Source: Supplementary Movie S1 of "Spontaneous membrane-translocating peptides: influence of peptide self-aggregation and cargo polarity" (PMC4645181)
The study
The authors attach small fluorescent dyes to a short peptide, TM9 (nine-residue motif PLIYLRLLR plus a Gly-Cys linker), add it to cultured cells, and use confocal imaging and other measurements to study how the labelled peptide interacts with cells.

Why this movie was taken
It follows unmodified, wild-type CHO-K1 cells (Chinese hamster ovary) in real time after TM9 labelled with ATTO 425 is added in serum-free medium. The peptide solution was not washed away before imaging. The matching figure gives 12 µM; the movie's own caption does not state a concentration. The single grey channel is ATTO 425 fluorescence (excited at 405 nm, collected at 450-550 nm). This dye is brighter in lipophilic surroundings than in water, so brightness does not report peptide amount alone. One confocal field, a single panel; there is no separate marker for membrane or nucleus. Imaging was at 37 °C with a 63x water objective. The frame interval, total duration and scale are not stated for the movie.

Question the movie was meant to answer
After the labelled peptide is added, how does the fluorescence in and around the cells change over time and space?

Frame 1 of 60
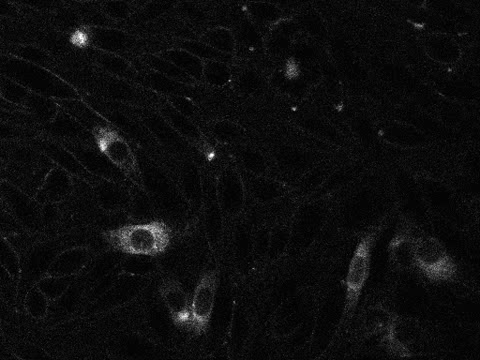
A near-confluent layer of CHO-K1 fibroblast-like cells is meeting TM9-ATTO 425, a short peptide rich in leucine with two positively charged arginines. Such a peptide could bind the negatively charged cell surface, slip its greasy side chains into the bilayer, and then either cross directly or be carried in by endocytosis. The movie tests which compartments light up, in what order, and whether all cells behave alike. ATTO 425 brightens in lipophilic surroundings, so the dark medium does not mean that peptide is absent.

Most cells are still dark inside, and their plasma membranes show only as faint outlines, consistent with a little peptide at the surface. A handful are already labelled throughout the cytoplasm. In the brightest, a grainy, mesh-like signal surrounds a dark nucleus, and a neighbour concentrates it on one side of the nucleus. This pattern suggests that dye has reached internal membranes, probably ER and perhaps Golgi, though without organelle markers that is a guess. These early cells may have leakier membranes or simply have taken up peptide sooner; some autofluorescence under 405 nm excitation is also possible. The compact bright bodies may be rounded or dying cells, or peptide aggregates.

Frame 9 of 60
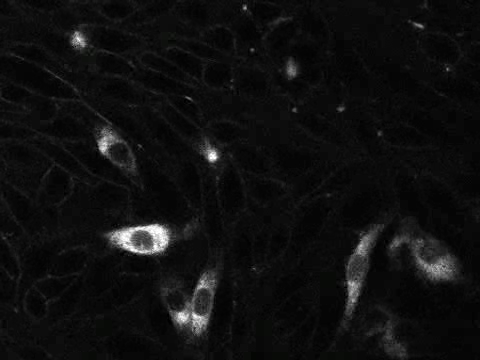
The cells that were already labelled keep loading, while their neighbours stay dark inside. The brightest cell gains signal steadily, its cytoplasm more than doubling until the mesh nearly fills in, and the spindle-shaped cell and the pair below brighten by smaller amounts. The compact bright body near the centre roughly doubles too and begins to widen, so it may be a cell starting to load. This weakens autofluorescence as the main explanation, since it should not climb like this. Either more TM9-ATTO 425 is entering or dye already inside is moving into more lipophilic sites; probably internal membranes act as a sink that holds the peptide.

The signal rises throughout the cytoplasm around a darker nucleus rather than as scattered puncta, which fits direct entry across a permeable plasma membrane better than endocytosis alone, though it does not exclude it. In the brightest cell the nuclear area also about doubles while staying much dimmer than the cytoplasm; some dye may be entering the nucleus, or labelled cytoplasm above and below may contribute.

The dark cells' outlines do not brighten; they only look clearer because the image is less noisy. Their presence around cells that stay dark inside suggests that peptide reaches these surfaces too, so the difference between cells probably lies in membrane crossing, not exposure.

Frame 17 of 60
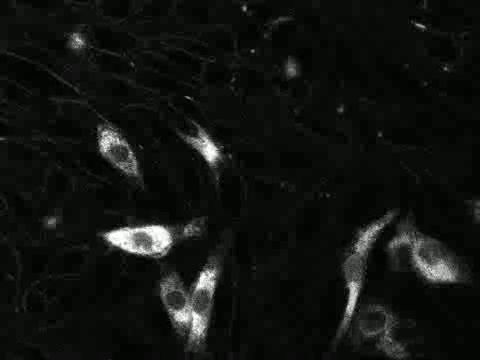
The peptide-permissive cells go on loading, and the dye is now spread through more of the cytoplasm in several of them. The dimmer cell of the touching pair fills in around its dark nucleus, and the upper-left cell, labelled mainly on one side of the nucleus before, is now grainy at both ends. In the lower-right group, a thin rim now encloses a nucleus that was barely outlined. This fits TM9-ATTO 425 partitioning into an extensive membrane network, probably ER, as more dye enters or redistributes. The brightest cell is near display saturation, so its further cytoplasmic uptake is hard to judge; its nucleus is still much dimmer but continues to brighten.

The compact central body brightens smoothly from frame to frame and lengthens into an elongated, labelled cell, so it was an early-loading cell rather than an aggregate. The outlines of dark neighbours fade everywhere in a single step, which is video compression and not peptide leaving membranes. Most neighbours still exclude the dye from their interiors, although a faint new patch appears at the left, perhaps another cell beginning to load.

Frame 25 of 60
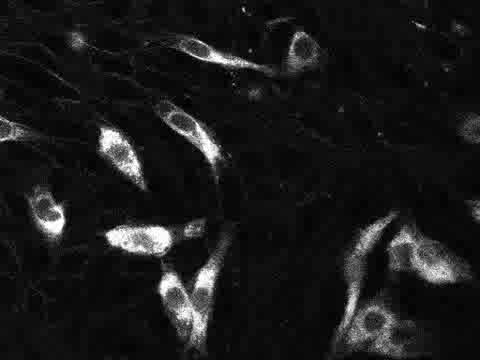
TM9-ATTO 425 is now breaching cells that had excluded it, and in each the label starts at one place and spreads. The faint patch at the left grows into a bright cap, then extends around the nucleus to the opposite end. A spindle-shaped cell near the top lights up mid-body and fills toward both tips. Its rounder neighbour grows from a compact spot into a perinuclear ring, so that spot, too, was a cell at the start of loading. Localised entry through a small membrane site would explain this, as "nucleation zones" do for some arginine-rich peptides. Two alternatives remain: entry from above or below the focal plane, or uniform entry that shows first where membranes are densest beside the nucleus.

The rim around the dark nuclei fits spread along ER and nuclear envelope, and the elongated central cell now fills past its nucleus. The staggered onset suggests each cell crosses its own threshold. In the first-loaded cells the nuclear areas also keep brightening, nearly doubling in the upper-left cell, so the nucleus may not be fully closed to the dye. The brightest cell's pointed end has become blunter, perhaps an early sign of stress.

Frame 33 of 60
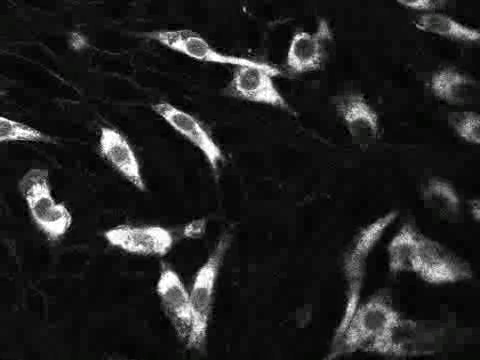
TM9-ATTO 425 is now entering a second wave of cells, mostly in the upper right, where nearly all had excluded it. The clearest recruit, beneath the upper spindle-shaped cell, goes from a faint spot beside its nucleus to a crescent, then a perinuclear ring, then label out to its pointed tip. This supports entry at one site followed by spread along connected membranes, probably ER and nuclear envelope. Its cytoplasm goes from dark to nearly saturated in about 6 frames, against 10 or more for the first-labelled cells, as if a barrier gives way and internal membranes quickly soak up dye. Clustering of recruits might reflect local peptide delivery or similar cell state; many central cells still exclude it.

The lower-right cells now differ. The spindle-shaped cell and the large cell beside it no longer brighten although they are not saturated, so their uptake or available lipophilic sites may be levelling off. The cell below them still brightens around its nucleus, and faint label appears around a second nucleus next to it.

The left-hand cell grows a dim, smooth, rounded cap beyond its bright grainy cytoplasm, and a small lobe on its flank. These may be blebs, hinting at membrane stress, though a slowly labelling thin cell edge could look similar.

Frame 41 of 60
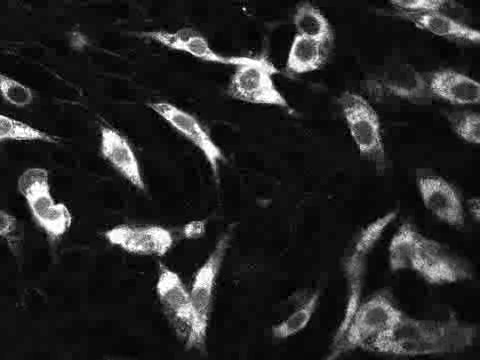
TM9-ATTO 425 keeps breaching new cells, and the dye spreads within each along a similar path. In the three right-hand recruits, label advances from a one-sided cap or crescent around the nucleus, and in the most central of them continues into the opposite tail. A newcomer near the bottom instead shows an early thin perinuclear rim before its cytoplasm fills, and another at the left edge also appears as a ring. This strengthens the case for dye running through ER into the continuous nuclear envelope, with the nuclear interiors of these recruits much dimmer than the rim.

Several recruits adjoin loaded cells: above the upper ring-labelled cell, beside the upper-right cell and at lower right. A shared local condition, or passage between recently divided sisters, could explain this, but chance is possible in so dense a layer.

In the early-loading cells the cytoplasm changes little, consistent with a plateau where it is unsaturated, but the nuclear areas still brighten. The touching pair shows this without full saturation, so slow entry of dye into the nucleus is likely, although cytoplasm above and below cannot be excluded. The left-hand cell's dim cap persists and its side lobe gains a sharper rim, favouring blebs and probable membrane stress.

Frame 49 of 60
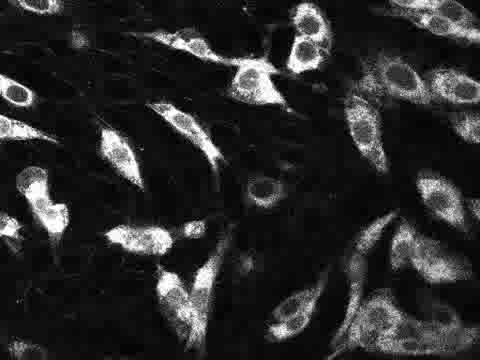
TM9-ATTO 425 is still recruiting scattered cells, including one in the central gap that had stayed dark, although most of the cells outlined at the start remain unlabelled. In the central recruit, label begins as a faint crescent on one side of the nucleus, creeps up both flanks and nearly closes into a ring. The upper-right recruit likewise goes from a one-sided band to a full perinuclear rim while its grainy cytoplasm fills in. Both again fit spread through ER and nuclear envelope, with the nuclear interior dim at this early stage.

The central cell touches no visibly labelled neighbour, so contact with a loaded cell is not required; each cell's own membrane state probably matters more. New cells also appear at the upper-left and lower-left edges, a faint arc forms around another nucleus at lower right, and the bottom newcomer now shows a second dark nucleus beside the first, either a labelled neighbour or a binucleate cell.

In early-loading cells the cytoplasm barely changes, supporting a plateau where it is unsaturated, while nuclear areas go on brightening slowly. The left-hand cell shows this best: it keeps its rounded cap, but its nucleus has brightened so far that it and the side lobe now blend into the body. Dye entering that nucleus, or the cell rounding up around it, would both produce this.

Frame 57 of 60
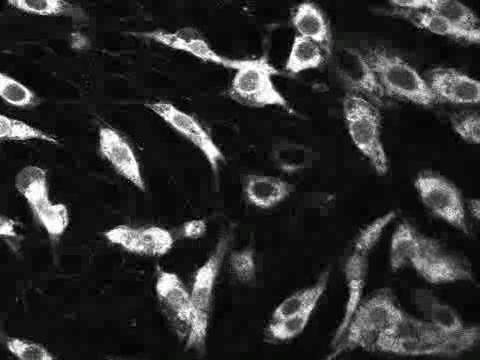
TM9-ATTO 425 is still breaching scattered cells, a few at a time, while most of the layer stays dark. It again spreads from one side of the nucleus. In the central cell the crescent has closed into a bright perinuclear ring with grainy cytoplasm outside it. Just above, a neighbour that showed only a faint patch now has a crescent under its nucleus and a dim rim around the rest. This neighbour lies close to a loading cell, though a shared local condition or chance could explain that. Below, a small spot has grown into a grainy patch with no clear nucleus, perhaps a cell cut near its top or bottom.

In the upper right, another dark nucleus is emerging beside the loaded cell, so some of the grainy band I assigned to that cell probably belongs to this neighbour. The two nuclei near the bottom now share one bright outline, but the second gained its rim several frames after the first and a faint line ran lengthwise between them before either was labelled. That favours two closely apposed cells over one binucleate cell.

In long-loaded cells the cytoplasm barely changes and most nuclei stay dimmer than it, consistent with retention on internal membranes. Several nuclei still creep upward, however, and the left-hand cell's is now hard to tell from its body. That cell's cap persists, with no sign of recovery or rupture.

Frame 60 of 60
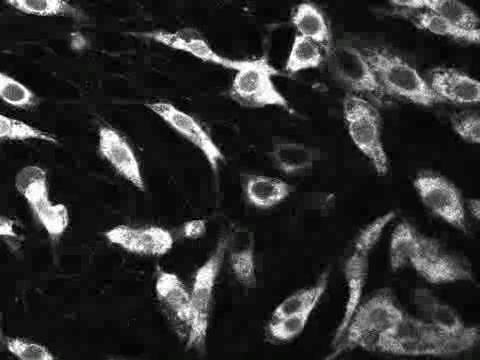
TM9-ATTO 425 is still working its way through the most recently breached cells. In the one above the bright central ring, label has crept from the crescent up both flanks, so a dim rim now nearly encircles the nucleus, again as expected for ER and nuclear envelope. The grainy patch below has extended into a longer cell, with faint edges flanking a darker area above it, possibly the nucleus. That weakens my suggestion of a cell cut near its top or bottom and better fits entry at one end followed by spread.

Long-loaded cells hold steady, and the blebbed left-hand cell neither recovers nor ruptures. Overall, a minority of the layer has loaded: bright label covers only about a quarter of this near-confluent field, and most cells outlined at the start never lit up. Those that did began at very different times and usually filled from one place, favouring a local membrane breach over gradual endocytosis. Cells therefore differ in whether they admit the peptide during the movie as well as when. Without membrane, organelle or viability markers, the route, the compartments and any lasting damage remain inferences, and brightness cannot be read as peptide amount.

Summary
TM9-ATTO 425 probably binds the cell surface, breaches the plasma membrane of a minority of cells and accumulates on internal membranes, where the dye brightens. At frame 1, a handful of CHO-K1 cells carried cytoplasmic label, while most showed only faint outlines. These early cells kept brightening through frame 17. Between frames 17 and 33, further dark cells loaded, particularly in the upper half of the field, and recruitment continued through frame 60. Even then, bright label covered only about a quarter of this near-confluent field, and roughly seven in ten of the initially dark cells had not loaded. Label often appeared on one side of the nucleus, then encircled it and reached the cell's tips, as expected for spread through ER and nuclear envelope; some recruits first appeared as rings. The cytoplasm of early cells changed little after about frame 33, suggesting a plateau where display saturation does not hide further rise, but their nuclear areas went on brightening. One left-hand cell kept a bleb-like cap from about frame 30 onward. The frame interval is not stated, so rates in minutes cannot be given.

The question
The movie answers this partly. It clearly shows that intracellular fluorescence rises cell by cell: few cells at frame 1, a few more at 17, more again at 33, and about a quarter of the field by 60, with most cells still dark. Within cells, grainy cytoplasmic signal spreads around a dimmer nucleus; the central cell goes from an incomplete ring at frame 49 to a bright, closed one at 60. The spaces between cells stay dim, yet early on they are slightly brighter than the unlabelled interiors, as expected if intact cells exclude peptide present in the medium. Surface outlines remain faint. The movie cannot establish peptide amount, because ATTO 425 responds to its surroundings, nor identify the compartments. Localised onset favours a membrane breach over gradual endocytosis, but does not prove it, since dense membranes beside the nucleus could simply become visible first.

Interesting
First, cells sharing one bath load at very different times or not at all, and individual sites in recruits then fill within about 5 to 20 frames. This suggests a cell-specific threshold, perhaps set by membrane composition, cell cycle or membrane potential; for cationic cell-penetrating peptides, potassium channels promote direct entry by keeping the membrane polarised [PMC8639150]. I am confident of the heterogeneity, not its cause. Tracking onset with voltage and cell-cycle reporters, across doses, would test it.

Second, nuclei slowly brighten after the cytoplasm has levelled off. In the touching pair, which is not fully saturated, the nuclear signal rises by about 30 to 50% between frames 33 and 60 while the cytoplasm stays level. Dye may therefore enter nuclei slowly. Other arginine-rich peptides do reach nucleus and cytosol [PMC6109075]. I am confident that the nuclear area brightens, only moderately sure that dye is inside it: cytoplasm above and below, or shape change, could contribute. Unsaturated z-stacks with a nuclear marker would help.

Third, the left-hand cell's rounded cap and side lobe suggest blebbing from membrane or cytoskeletal damage. I am moderately sure they are blebs, unsure that peptide caused them. Membrane and calcium reporters, a membrane-impermeant viability dye, and dye-only and illumination controls could distinguish damage, repair and phototoxicity.

